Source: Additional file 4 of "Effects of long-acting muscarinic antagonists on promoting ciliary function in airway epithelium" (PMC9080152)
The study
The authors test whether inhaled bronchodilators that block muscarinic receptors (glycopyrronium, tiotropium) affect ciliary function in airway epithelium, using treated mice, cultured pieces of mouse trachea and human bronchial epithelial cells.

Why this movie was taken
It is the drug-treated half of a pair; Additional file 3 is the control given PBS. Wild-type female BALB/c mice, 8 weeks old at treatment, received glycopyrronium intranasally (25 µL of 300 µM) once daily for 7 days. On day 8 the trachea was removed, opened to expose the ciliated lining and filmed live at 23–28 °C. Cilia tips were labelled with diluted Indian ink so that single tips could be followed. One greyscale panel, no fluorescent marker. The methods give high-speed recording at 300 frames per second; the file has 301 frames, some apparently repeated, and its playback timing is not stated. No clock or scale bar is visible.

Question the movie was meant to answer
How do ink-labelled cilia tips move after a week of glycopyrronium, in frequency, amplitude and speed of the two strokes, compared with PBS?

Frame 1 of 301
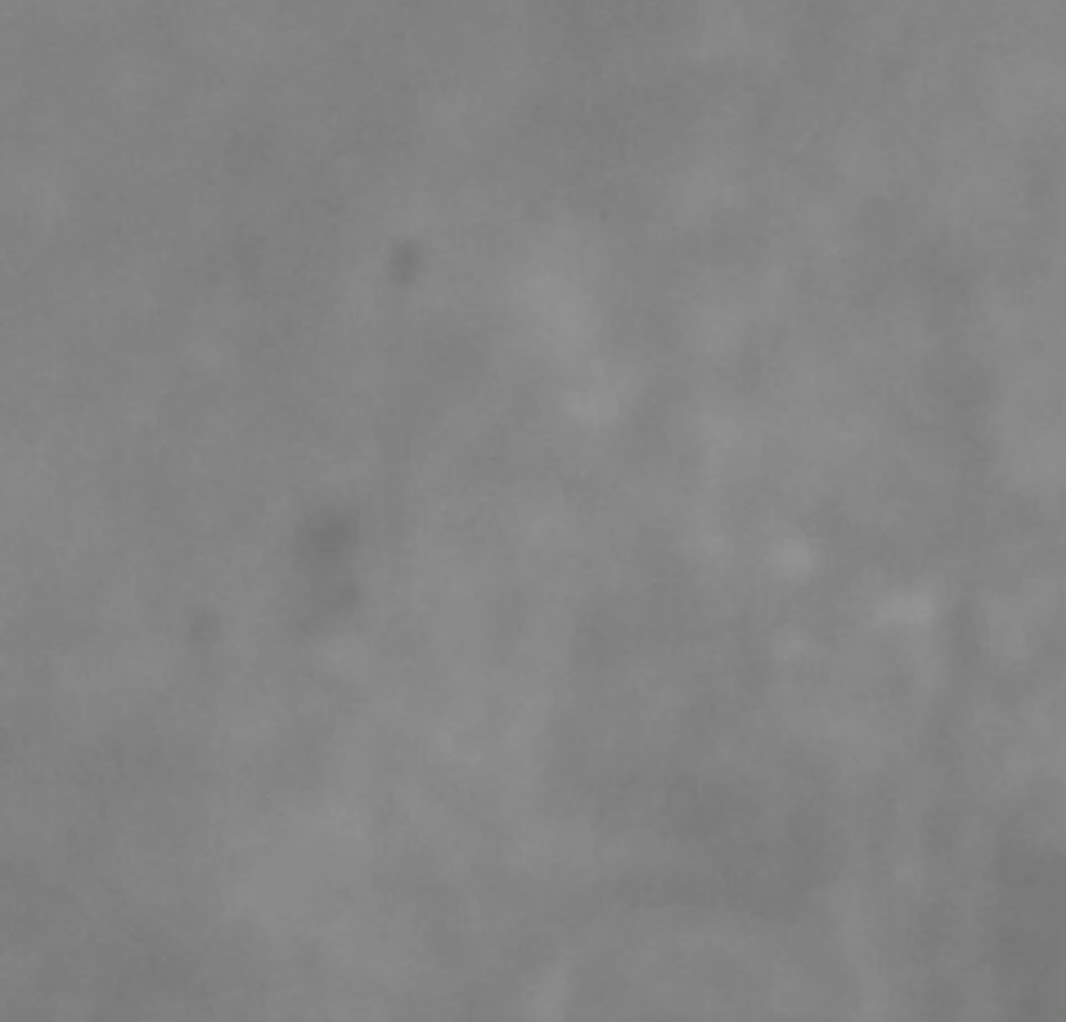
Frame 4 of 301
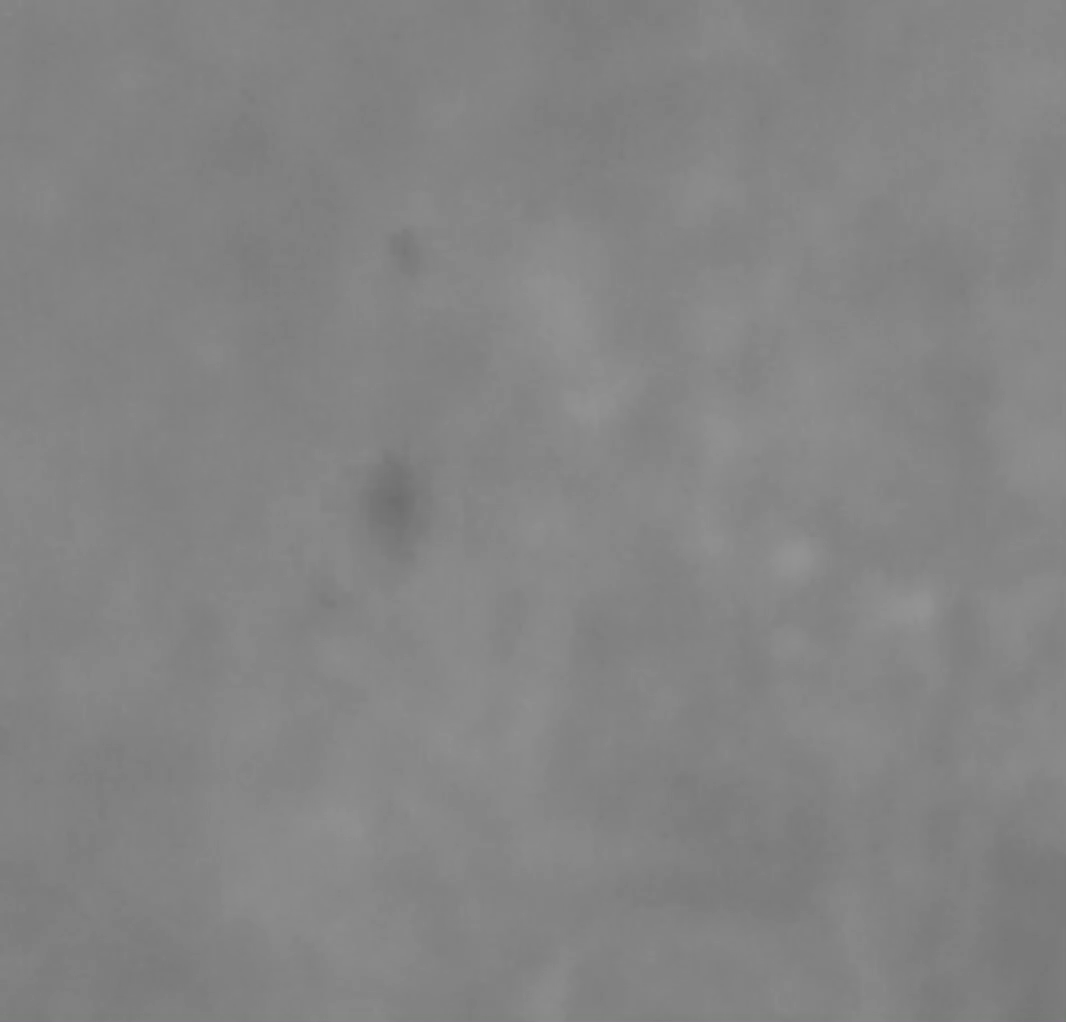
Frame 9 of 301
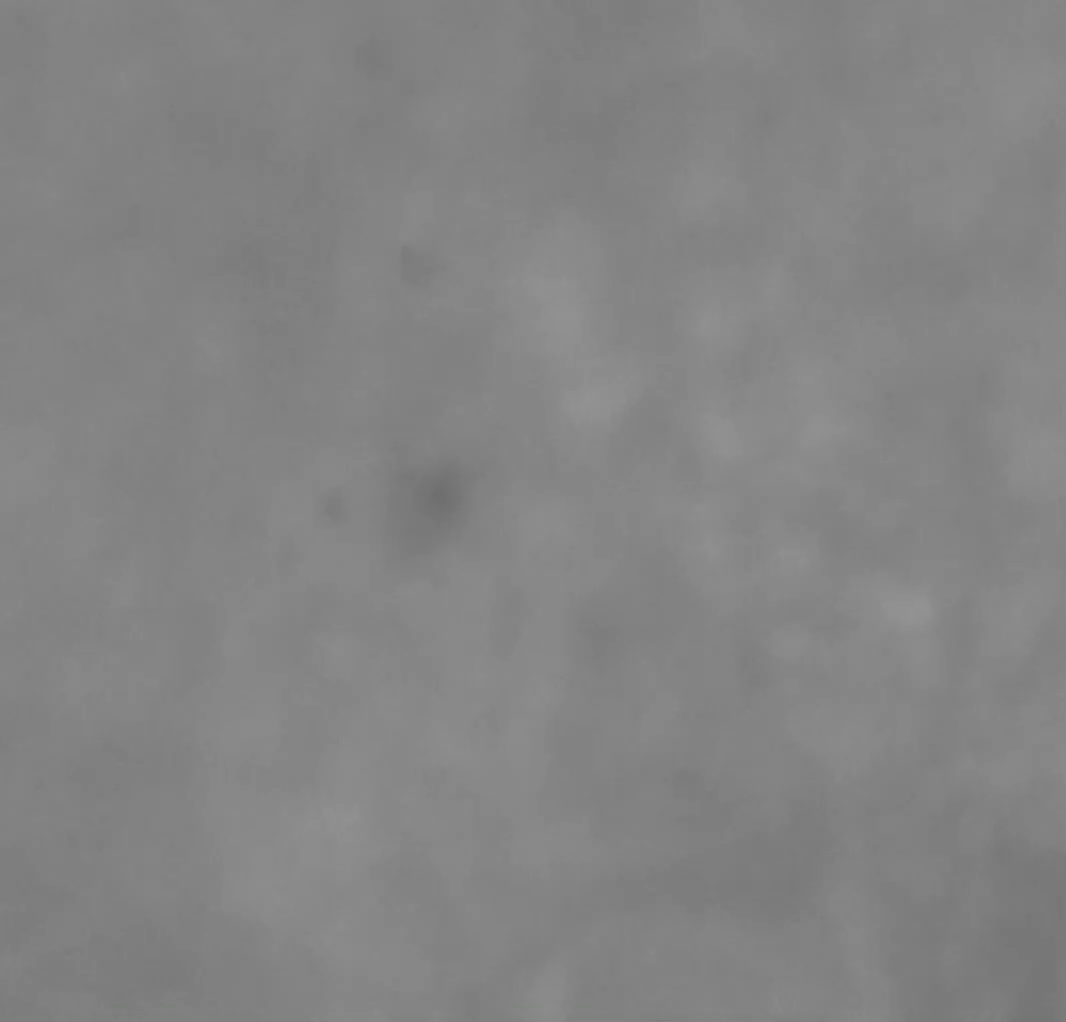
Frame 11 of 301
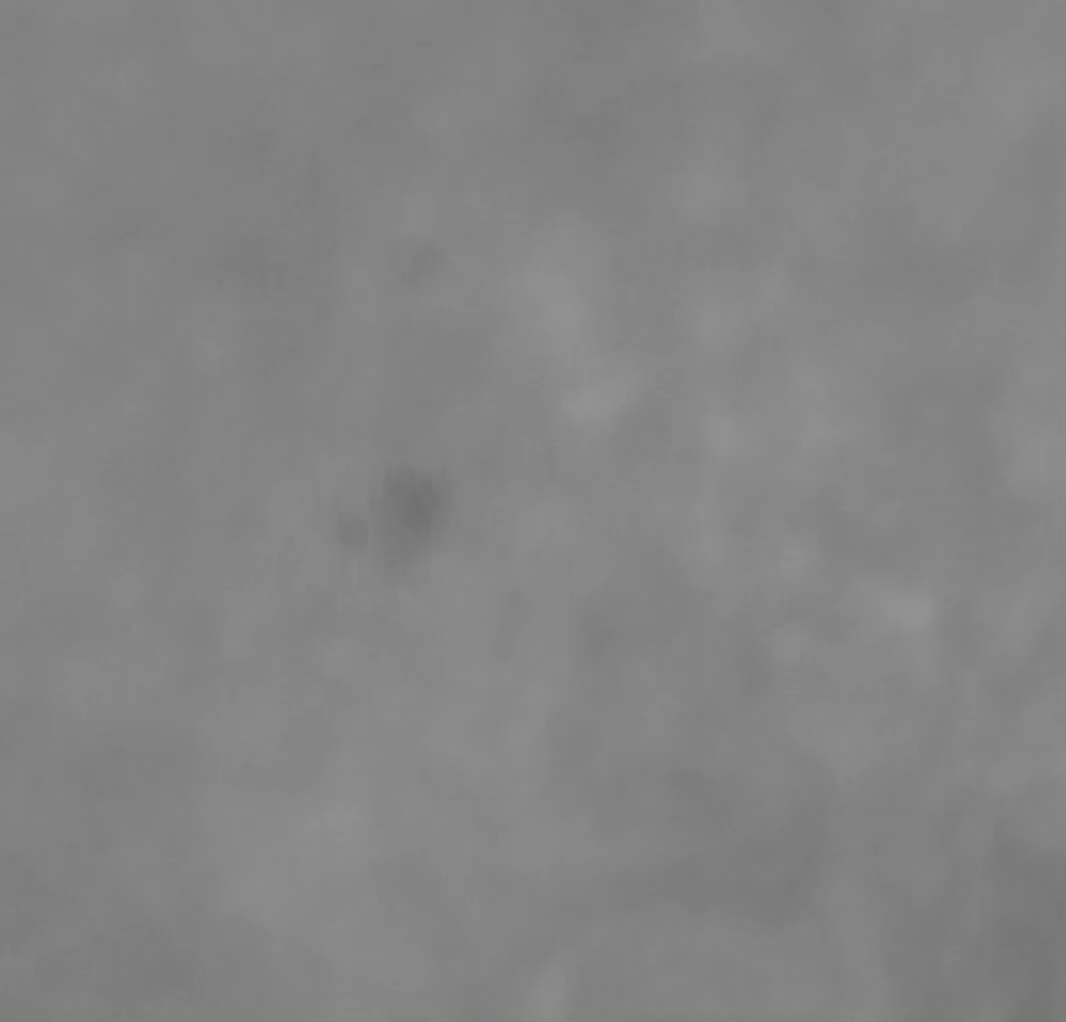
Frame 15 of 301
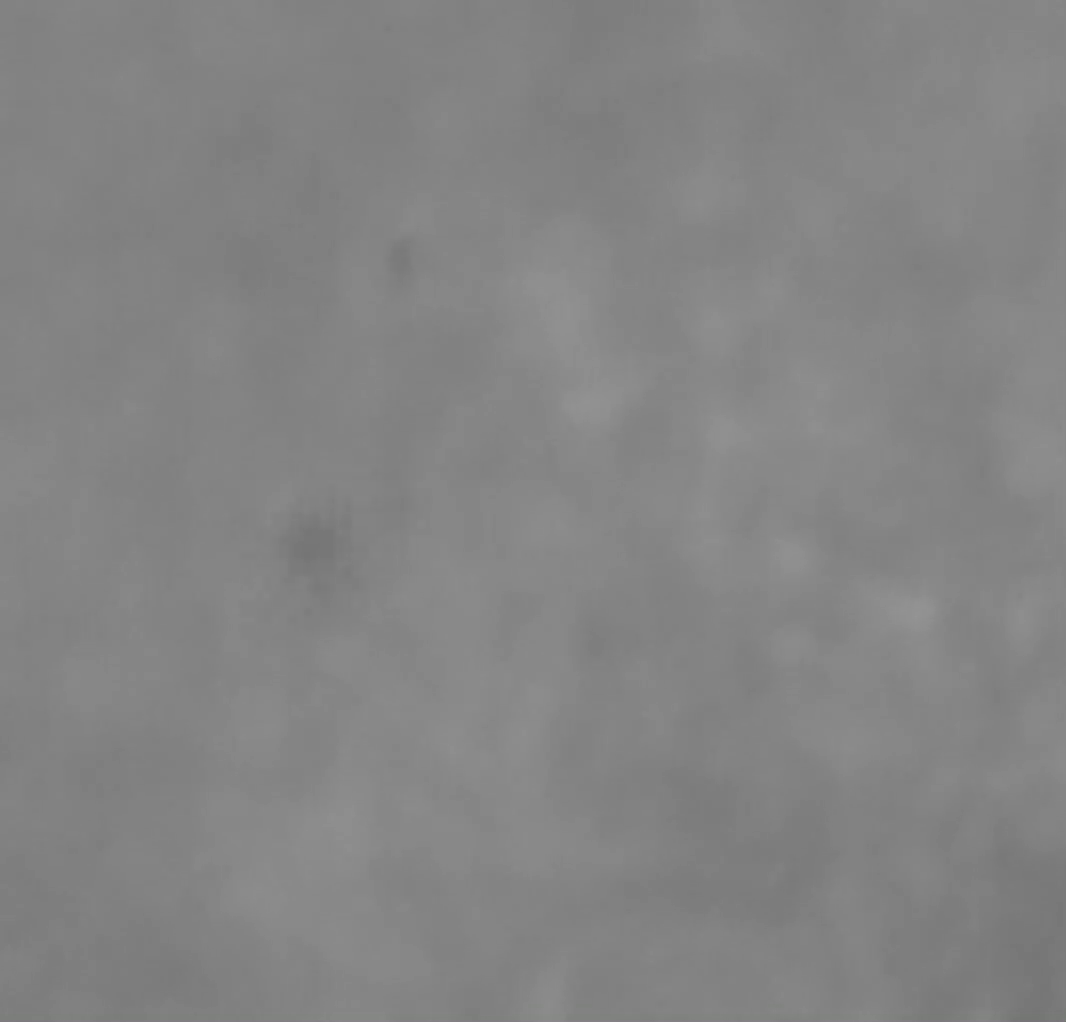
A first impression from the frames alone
Fast beat after a week of muscarinic block, at sub-physiological temperature. The kymograph shows 22 evenly spaced passes about 13.8 frames apart, or about 22 beats per second if every frame is 1/300 s. The summary gives about 14 per second for the PBS movie. Acetylcholine acting through M3 receptors is known to speed beating, so a block might be expected to slow it or leave it unchanged. A faster beat could mean loss of an M2 brake, a rebound after washout of the last dose, or altered mucus or fluid load. It could equally be a warmer preparation, a different cell or region, or different timing of the two files. One movie per arm cannot separate these.

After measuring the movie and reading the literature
Cilia beat faster after muscarinic-blocker treatment, as published
In one treated and one saline film, the ink-tagged cilia beat about 22 and 14 times a second; this is the paper's own headline result, but unlabelled cells in the two films do not differ clearly, so the pair alone does not show a drug effect.

The inked cilium in the glycopyrronium movie sweeps with great regularity: 22 upward passes, 13.81 ± 0.39 frames apart, or 21.7 beats per second at the stated 300 frames per second, steady through all three thirds of the film. A second, noisier deposit has a spectral peak near the same rate. The one inked site in the saline movie beats at 14.1. The first reader's numbers are right, for one site against one.

Both videos show the same four-frame rhythm of change, but the ink tip steps equally at every position in it. This is compression, not duplicated frames. True camera intervals cannot be read from the files.

Does the drug explain the gap? The test these films allow comes out against a field-wide effect. Faint flicker of unlabelled cells yields patches with a frequency that agrees between film halves better than chance. The 21 drug patches have a median of 18.8 beats per second and the 34 saline patches 16.2, p = 0.40; away from the ink, medians are 15.2 and 16.0, p = 0.56. Four saline patches beat faster than the drug-treated inked cilium. Patches are not independent animals, and one field per arm has little power, so this neither proves nor excludes an effect. It does show that ordinary variation is wide enough to produce the pair.

The paper reports the finding. Figure 1E gives medians of 15.23 and 18.17 per second in 30 cilia per arm, with overlapping ranges. The movie ratio, 1.54, is larger than the published 1.19. The bead movies likewise show 2.4-fold faster flow (50 and 55 moving tracks) where the paper averages 1.24-fold. The examples are stronger than the averages.

The authors also report faster beating after one hour of drug in trachea and in human cells, which argues against washout rebound and mucus load. An M3-preferring blocker speeds beating; M1 and M2 blockers were reported without effect, though both medians sit above control, so an M2 brake is made less likely but not excluded. The mechanism is open by the authors' own account. Two cautions apply: about three tracheas per group, and control medians from 13.48 to 17.58 between experiments, a wider span than the 2.9 effect. Temperature, about 0.4 beats per second per degree (my slope), was not fixed.

In sum, the observation is confirmed and already published; a drug contribution is plausible from the paper, but this pair alone does not establish it.

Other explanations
1. Cell or region variation, without need of drug. FOR: patches run 10.6-22.2 Hz in GLY and 7.2-23.6 in PBS, with no significant difference; published ranges 10.55-23.44 and 8.20-22.27 overlap. AGAINST: the paper's group difference. 0.3 as sole cause; near certain as contributor.
2. Temperature. FOR: 23-28 °C allowed; mouse trachea 12.6 Hz at 22-24 °C and 18.2 at 37 °C, about 0.4 Hz per degree by my estimate, so about 2 Hz over the range. Too small for 7.6 Hz, comparable with the published 2.9 Hz if arms were not interleaved, which is not stated. AGAINST: distant patches do not differ, as a warmer field would require. 0.04 as sole cause.
3. Different frame timing. AGAINST: same frame count, codec pattern, and no duplicated tip positions; distant patches have the same median, which a 1.54-fold clock error would not give unless cells offset it. 0.02.
4. Loss of an M2 brake. FOR: a review says M2 suppresses transport; gallamine median 17.58 vs control 15.23 Hz. AGAINST: authors report gallamine as without effect on frequency, flow unchanged (7.79 vs 8.00), and the M1 blocker gave the same 17.58. Not excluded. 0.08 as the mechanism.
5. Rebound after washout. AGAINST: rise during 1 h of drug incubation. Untested for the 7-day arm. 0.04.
6. Mucus or fluid load. AGAINST: rise in submerged trachea and cultured human cells. Untested here. 0.04.

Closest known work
PMC9080152 (source, opened): the same experiment, movie and result; nothing in the first reader's claim is left as new. PMC12649418 (review, opened): cites it and states LAMAs stimulate cilia directly; also summarises M3 enhancing and M2 suppressing transport. PMC7590254 (same laboratory, opened): same ink assay; influenza raises CBF 14.94 to 19.92 Hz with unchanged amplitude and both strokes faster; differs in stimulus. PMC2654158 (opened): atropine blocks muscarine-driven transport in mouse trachea; does not show an antagonist speeding beats. PMC4199259 (opened): temperature dependence. Yaghi et al. (tiotropium, COPD nasal cells) and Klein et al. 2009 known only as cited in checks. What is left from my work is a caution only: the movie pairs exaggerate the published averages, and distant unlabelled cells do not differ.

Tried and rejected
Background cells as support for a drug shift (my first draft): withdrawn. The pixel medians, 19.4 vs 15.6 Hz, were inflated by large patches near the GLY deposit; by patch p = 0.40, and far from deposits 15.2 vs 15.6 Hz. A selective cut in pause and return (first draft): withdrawn, as cycle shares are nearly the same. Frame duplication: rejected by equal tip steps. Splice at frame 251: in both files, no phase break. Undetrended peak maps: contaminated by drift, replaced. Micrometre amplitude: no scale bar. Crossing counts on the small deposit: unreliable. The ink deposits were the positive control for the maps, giving about 21.8 and 14 Hz.

